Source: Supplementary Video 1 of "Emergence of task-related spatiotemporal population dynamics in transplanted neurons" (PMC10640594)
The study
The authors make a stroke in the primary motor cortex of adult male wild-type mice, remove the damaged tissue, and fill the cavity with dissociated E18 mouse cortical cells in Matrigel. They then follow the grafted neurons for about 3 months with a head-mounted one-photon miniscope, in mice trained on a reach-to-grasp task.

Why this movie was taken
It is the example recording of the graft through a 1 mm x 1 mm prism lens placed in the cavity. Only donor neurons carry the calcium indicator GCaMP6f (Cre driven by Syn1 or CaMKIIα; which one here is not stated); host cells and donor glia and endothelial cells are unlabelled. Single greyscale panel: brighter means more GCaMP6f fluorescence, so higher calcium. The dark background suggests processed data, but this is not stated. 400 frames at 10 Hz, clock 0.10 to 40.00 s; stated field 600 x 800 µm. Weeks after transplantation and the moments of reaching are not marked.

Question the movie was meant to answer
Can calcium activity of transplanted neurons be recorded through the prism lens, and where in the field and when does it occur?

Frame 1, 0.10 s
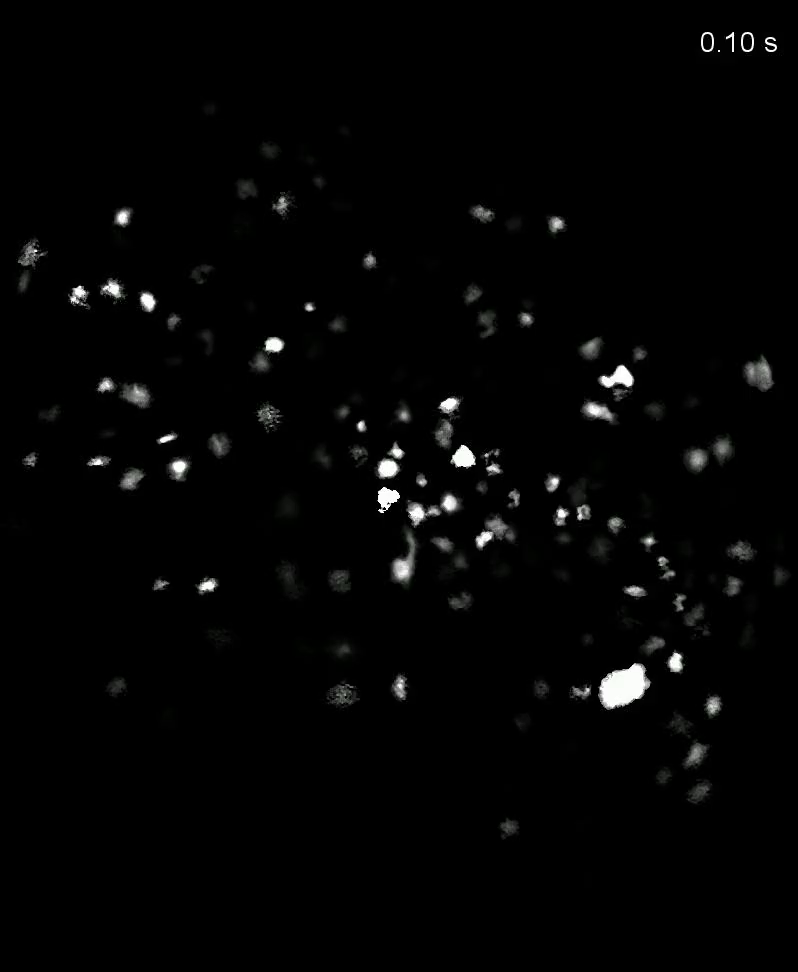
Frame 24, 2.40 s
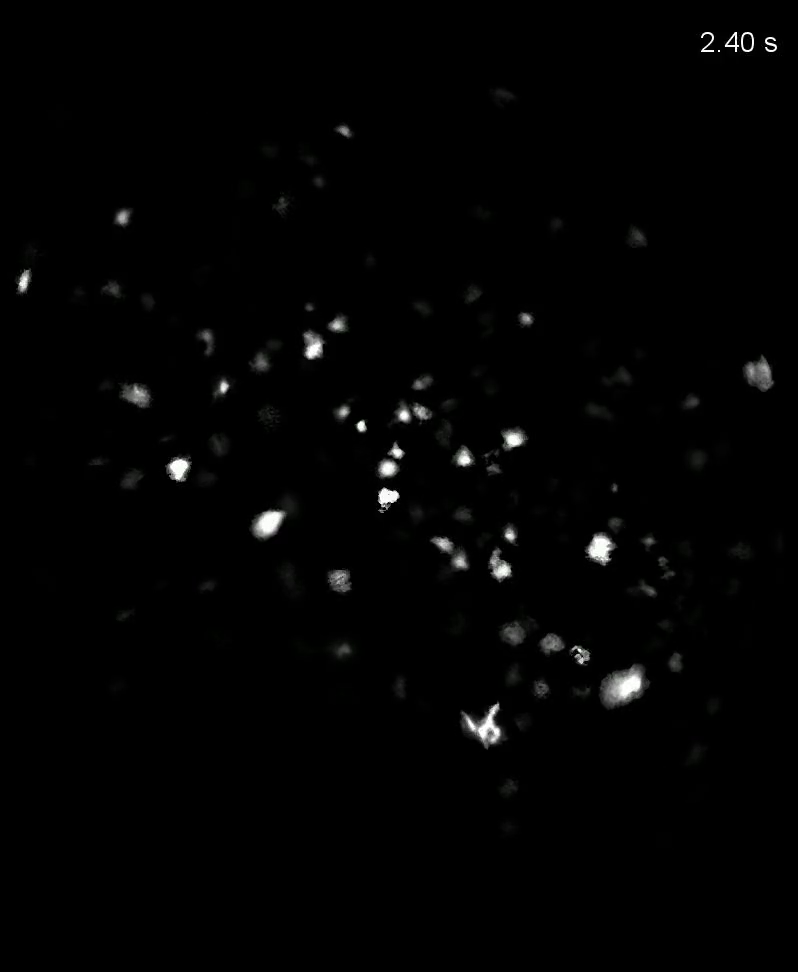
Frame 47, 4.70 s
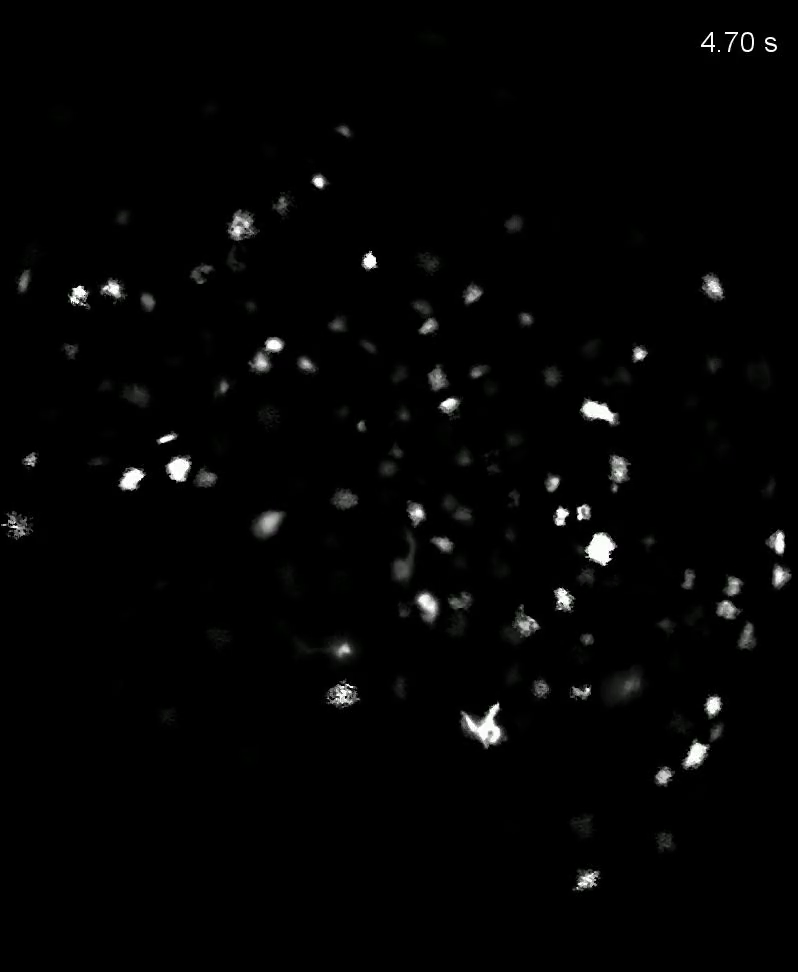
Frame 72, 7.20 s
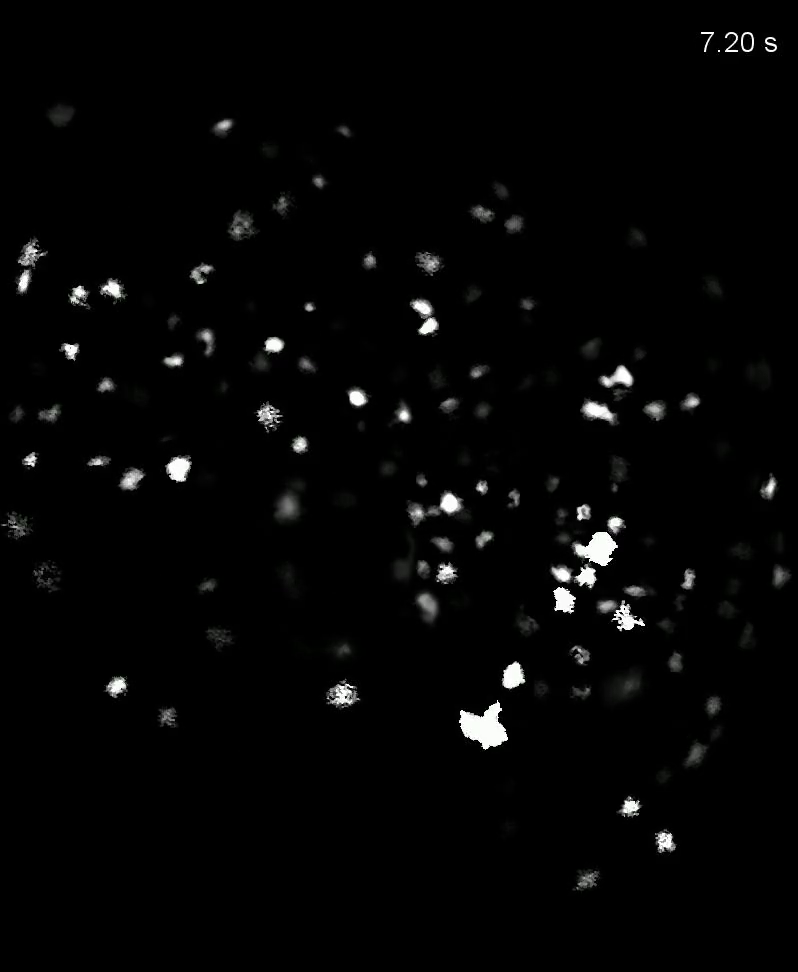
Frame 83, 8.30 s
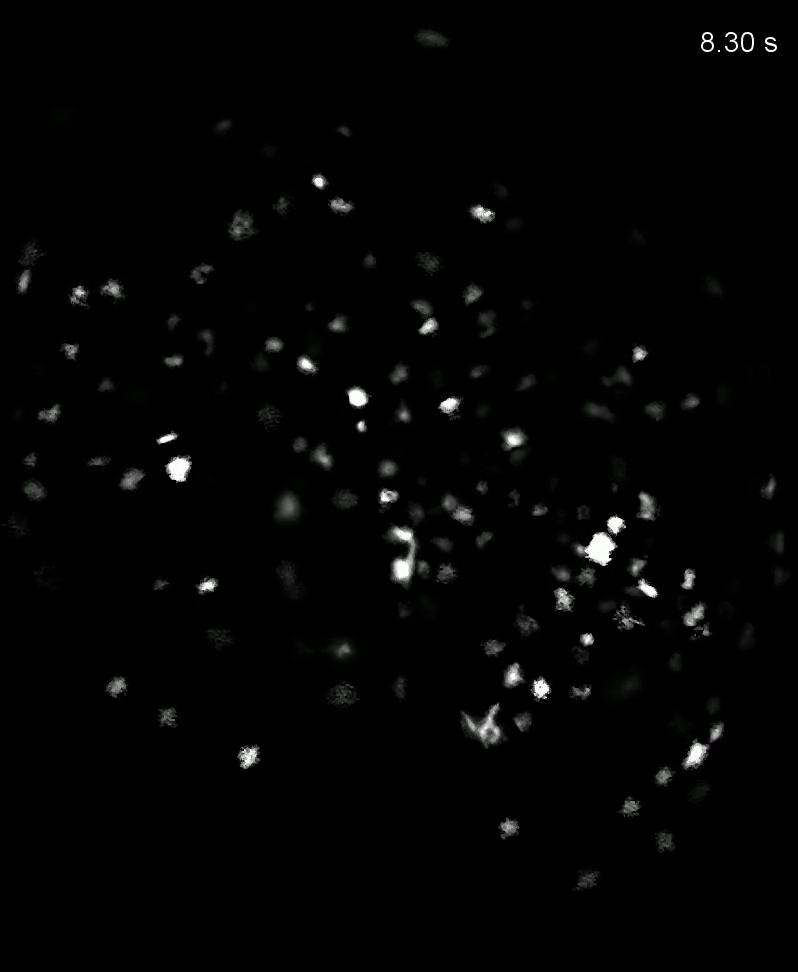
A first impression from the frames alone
Widely separated margin cells share slow on and off epochs lasting several seconds. Seen: the adjacent pair at one margin and the doublet across the field are both bright around 15, 19 to 24 and 36 to 40 s, and both are weak or dark through most of 9 to 14 and 26 to 34 s. Central cells stay active in those quiet epochs, so the whole image has not dimmed. The earlier analysis found a leading shared pattern explaining 15% of variance, above time-shifted controls. Established: arousal, movement and neuromodulators impose slow shared fluctuations on cortex. Inference: grafted neurons may inherit a host brain state, or the graft may generate its own slow state. Neither has been demonstrated here.

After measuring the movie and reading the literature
Scattered grafted neurons fire together in bursts
In one 40-second recording from a mouse brain graft, 13 of 219 transplanted cell signals, scattered up to about 570 µm apart, brighten together in brief repeated bursts and fall nearly silent together for 6 to 10 seconds while many other cells stay active; the cause was not tested and may simply be the animal's reaching trials, which the movie does not mark.

The cause of this pattern could not be tested: the movie has no trial or movement marks, and the raw images needed to check motion are not available. What follows separates what is seen from what is guessed.

Seen. The left-margin pair and the doublet about 410 µm away rise and fall together: all six pairwise correlations are 0.81-0.85, and all four are almost dark at 9-14 s and 26-34 s. They belong to a group of 13 of 219 ROIs (the four included) that follow the seed at r above 0.7, where shifted seeds give none. With the seeds excluded, membership in the first 20 s predicts the second 20 s, rho 0.65 against a null maximum of 0.36.

The 'on' epochs are clusters of synchronous transients, not a sustained state. In six bursts 11-13 of 13 core ROIs take part (descriptive because cells and bursts came from the same traces); jittering events by 0.3 s breaks the alignment. Members lie mid-field as well as at the margins (p=0.086). In the 10 s silence 5 of 196 core events occur, while other ROIs together fire 56 events per second against 62.

Limits. Mean brightness does drop in the quiet epochs, and shared variance without the group still exceeds chance (10.9% against 9.3% maximum), so the group is the strongest part of the shared activity, not all of it. The video is very probably a rendering of CaImAn components. Group footprints are rougher than others (p=0.015); against artefact, smooth-footprint cells belong too and neighbours do not follow. I hold artefact at 20%.

Inferred. Recruitment by the reach task is my best guess at 45%: the paper shows cue- and task-modulated cells and host axons, Fig. 4b shows co-firing in one trial epoch, and the untested 16 s recurrence is of the order of the 24 s trial spacing. Against it, burst order does not repeat and task labels could not be transferred. Host arousal and graft-intrinsic bursting remain open. Repetition was 0 of 1 usable movie; Movie 3 is marginal.

The nearest paper is the source, which already reports task co-firing and early co-firing outside the task; other grafts follow host input or are spontaneously active. New here is only the scattered layout and shared silences in one recording. Aligning raw traces to trial times, with motion regressors, would decide it.

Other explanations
1. Host arousal or locomotion state independent of trials, about 17%. For: seconds-long grouping, wide scatter, residual shared variance outside the group. Against: few cells follow strongly; events align below 1 s. Untested: no pupil or movement trace.
2. Bursts generated inside the graft, about 18%. For: the paper describes early grafts co-firing outside the task and cites synchronised bursting in transplants and cultures; firing of remaining ROIs around bursts is slightly raised (0.268 against random median 0.233, 95th percentile 0.264). Against: most ROIs do not join. Untested: no silencing of host input.
3. Brain motion, background or extraction artefact, about 20%. The movie is very probably a rendering of denoised CaImAn components: background 0.003 grey levels, ROIs 99.5% rank one, smooth decays, Methods. For: module footprints are rougher (0.26 against 0.20, p=0.015; rho=0.27 with r), several are speckled. Against: smooth ROIs belong too (r>0.5 in 14 of 109 smooth, 19 of 109 rough; the doublet is smooth or intermediate); neighbours do not follow; event times differ between members. The deciding test, raw-data motion regression, cannot be run.
4. Chance from slow traces: rejected by shift and split-half nulls.
5. Wholly global dimming or splicing: rejected. Mean brightness does fall in quiet epochs, but other ROIs keep about 90% of their event rate, and no near-duplicate frames were found.

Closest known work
Nearest: PMC10640594 (source, opened): same preparation; co-firing and shared task variance already reported, and early co-firing outside the task. What is left as new: in one 40 s continuous stretch, a strongly co-active group of 13 of 219 ROIs that is spatially scattered and shares silences of 6-10 s.
PMC9952056 (opened): dissociated embryonic mouse cells grafted into aspirated adult cortex, probe recordings; spontaneous spiking, LFP spectra similar to control, visual responses. The passages read show no cell-resolved distributed group with shared silences.
PMC9792589 (opened): human organoids in mouse retrosplenial cortex; visual responses, spiking phase-locked to surrounding LFP, anaesthesia response differing from host. Supports host drive of grafts; differs in species, method and time scale.
PMC8853659 (not opened, abstract opening): arousal and population dynamics in normal cortex; no graft.

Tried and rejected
Duplicate or spliced frames: none found. Chance correlation: rejected. Wholly global dimming: rejected, though mean brightness does fall. Local light spread: neighbours do not follow. Repeatable order inside bursts: none. An opposed population in the silences: 13 ROIs with r<-0.35 against null 95th percentile 10 and maximum 11, weak, not claimed. Purely marginal group: p=0.086. Task labels from Fig. 2c and registration of Movie 2: failed. The module as the only shared structure: not supported; PC1 without it 10.9% against null maximum 9.3%, and two of the 25 strongest far pairs lie outside it. Speckled-footprint bias: present but partial.

